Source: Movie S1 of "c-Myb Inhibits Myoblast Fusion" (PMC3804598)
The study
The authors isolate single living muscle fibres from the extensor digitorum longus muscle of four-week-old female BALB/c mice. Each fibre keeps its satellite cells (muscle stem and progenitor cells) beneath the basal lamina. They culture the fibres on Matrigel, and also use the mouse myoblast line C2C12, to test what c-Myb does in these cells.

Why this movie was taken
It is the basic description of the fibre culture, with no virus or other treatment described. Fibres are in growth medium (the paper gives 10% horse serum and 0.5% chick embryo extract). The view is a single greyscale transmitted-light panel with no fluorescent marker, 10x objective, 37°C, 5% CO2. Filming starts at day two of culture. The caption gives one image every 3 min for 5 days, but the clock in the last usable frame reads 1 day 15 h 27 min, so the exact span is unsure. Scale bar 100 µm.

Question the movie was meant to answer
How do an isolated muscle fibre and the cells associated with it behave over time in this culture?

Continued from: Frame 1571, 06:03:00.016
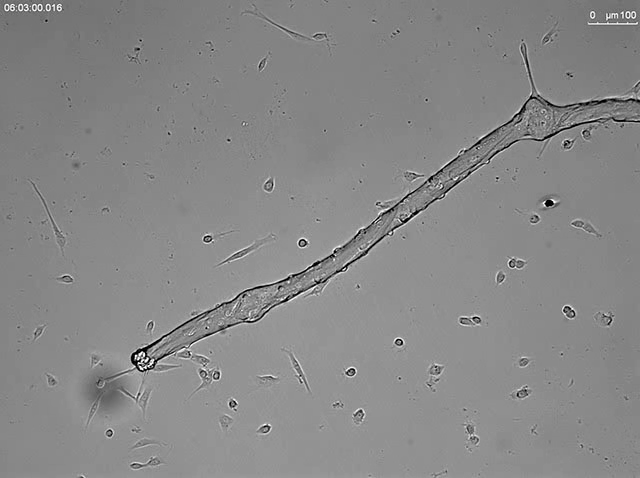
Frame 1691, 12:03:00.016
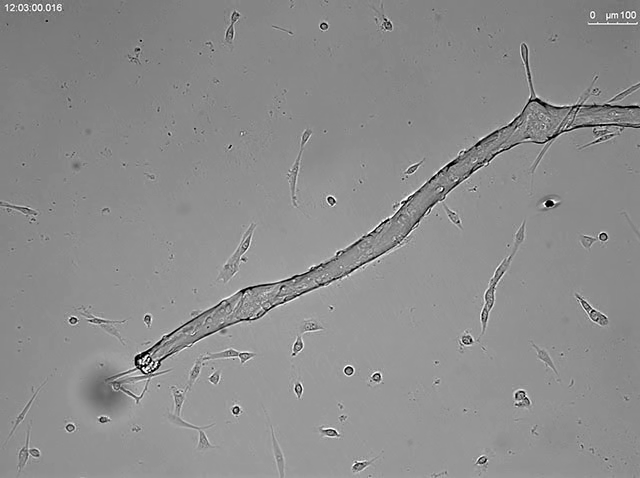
The progenitors now hold some contacts long enough to line up as multicellular chains, qualifying my earlier picture of uniformly brief adhesion. Beyond the bend, cells gather from about 08:03. By 11:15 they form an end-to-end file, now roughly 270 µm long with several swellings. Nearby, two overlapping cells stay joined for about 3 h, and a side-by-side group above the fibre persists similarly. In other myoblast cultures, cadherin-mediated alignment precedes fusion, so this may be early differentiation, but constrictions between bodies remain and fusion cannot be shown.

Proliferation continues: above the fibre, one cell is a pair by 08:03, and its probable daughters separate by 09:15. Numbers rise only slightly above fifty. One round cell below the fibre neither spreads nor divides for all 6 h, so it is probably not in normal mitosis.

At the bend, very elongated cells straddle the far arm. The fibre's middle bows some 20–30 µm while its width holds, consistent with shifting anchorage tension.

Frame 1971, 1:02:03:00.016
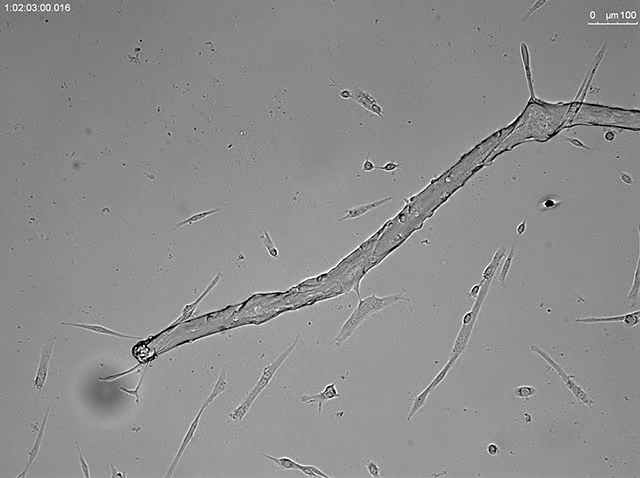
The progenitors are probably shifting from proliferation toward differentiation and fusion. Separate cell outlines fall from over fifty to about thirty-five in 14 h, while large elongated bodies become common. Death or exit from view could contribute to the drop. A two-lobed round body below the fibre at 16:51 had kept about the same size and place for some two hours, so it is not evidence of a new division.

Beyond the bend, the file regrouped into a branched cluster by 19:15, realigned by 21:27, and is now a nearly 400 µm body with long stretches lacking its former constrictions. This is the strongest sign yet of a nascent myotube, though small cells still sit along it and unlabelled light cannot show membrane fusion. Below the fibre, overlapping cells likewise give way to a continuous spindle of about 210 µm. In other myoblast cultures, myogenin and the fusogens Myomaker and Myomerger drive this step.

A broad cell on the fibre's lower edge spread by 19:15 and stays tethered by a stalk. The fibre there bows some 30 µm toward it, possibly pulled by its traction, but remains slender.

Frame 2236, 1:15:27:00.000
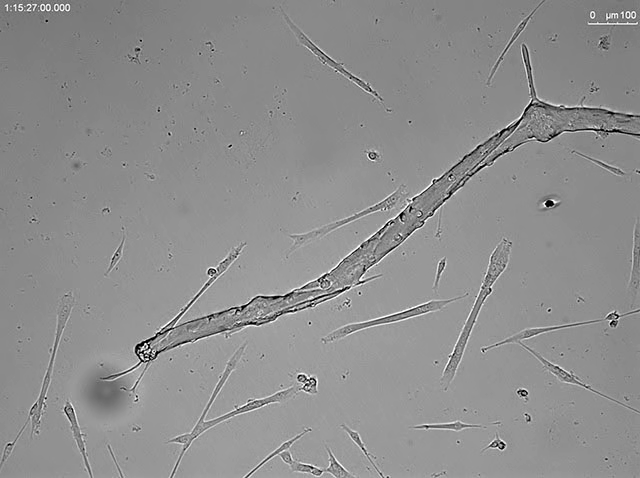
The progenitors now mostly look like elongating, probably fusing myocytes, and separate outlines fall only slightly, to about thirty. Above the fibre, two spindles meet end to end by 13:15 and form a continuous body about 260 µm long by 15:27. Near the top of the field, two overlapping spindles similarly give way to one of about 290 µm. Beyond the bend, the nascent myotube shortens from nearly 400 to about 320 µm but becomes smooth along its whole length by 11:03. One round neighbour leaves it and later respreads as a spindle, so contact does not ensure fusion. Even here, only a membrane or nuclear label could prove it.

Length alone is weak evidence: the tethered cell detaches by 04:27, then lengthens from roughly 180 to 300 µm without a visible partner. The fibre does not spring back, weakening my traction idea. A round cell below becomes a doublet by 13:15, possibly a late division. The fibre remains slender, with an elongated cell apparently aligned along its lower edge.

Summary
The muscle fibre carries quiescent stem cells beneath its lamina. In other cultures, isolation and growth factors activate them to leave, divide, differentiate and fuse. Here the matrix was almost free of cells at 0 h. Division began early: one emigrant beside the kink split by 08:12 and its daughters returned to the fibre, and another pair formed near the ragged end by about 09:36. By 13:48, four probable progenitors lay on the matrix. Between about 18:48 and 21:12 all four divided, making eight, and further rounds followed near 31–37 h and 44–48 h. Numbers reached about 25 by 1:22:48 and 40 by 2:17:00, while most contacts stayed brief. The clock then restarted without a visible gap. Outlines passed fifty by 12:03 on the second clock, and cells held contact as chains. By 1:02:03 separate outlines fell to about thirty-five, and by 1:15:27 to about thirty, many of them bodies 200–400 µm long, probably nascent myotubes. The few remaining round cells and doublets suggest little late division. The fibre shortened slowly, straightened its bend and trailed anchored strands, yet stayed slender and never hypercontracted.

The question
The movie answers it partly. It clearly shows that the fibre survives and that associated cells emerge, migrate in both directions, divide and finally become long bodies. The bare matrix at 00:00, eight cells at 1:05:36, about forty at 2:17:00, spindles and small clusters at 05:27 (second clock) and elongated bodies at 1:15:27 show the sequence. Intervening frames show daughter pairs at 08:12, 19:36, 32:24 and 57:00. Successive rounds suggest cycles of roughly 8–17 h, close to the 5–18 h seen in other fibre cultures (PMC3157006), though lineages are inferred. It cannot prove that the cells are satellite cells, that membranes fuse, or that any progenitor joins the fibre. One fibre, no markers and cells crossing the field edge limit counts and lineages. The two clocks add up to about 4.7 days.

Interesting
First, progenitors return to the fibre after leaving, and daughters did so after dividing at about 8 h and again after 19 h. Niche attraction or random exploration could explain this; I am fairly sure of the traffic, unsure of its cause. Labelled cells tracked on live fibres, killed fibres and inert strands would separate them, with Pax7 and MyoD staining for fate.

Second, contacts change from minutes or a few hours to lasting chains, just before separate outlines fall; one round pair that stayed joined from 65 h for over half a day is an early exception. A switch in adhesion may license fusion even in growth medium. My confidence is moderate. Live membrane and nuclear labels, myogenin reporters, and cadherin or Myomaker blockade would test it.

Third, the fibre shortens against a strand at its old corner, whose tip itself shifts. Lamina, membrane or an adherent cell could bear the tension. The shortening is clear; the mechanism is a guess. Laminin and membrane staining, cutting the strand by laser, and myosin inhibition would test it.

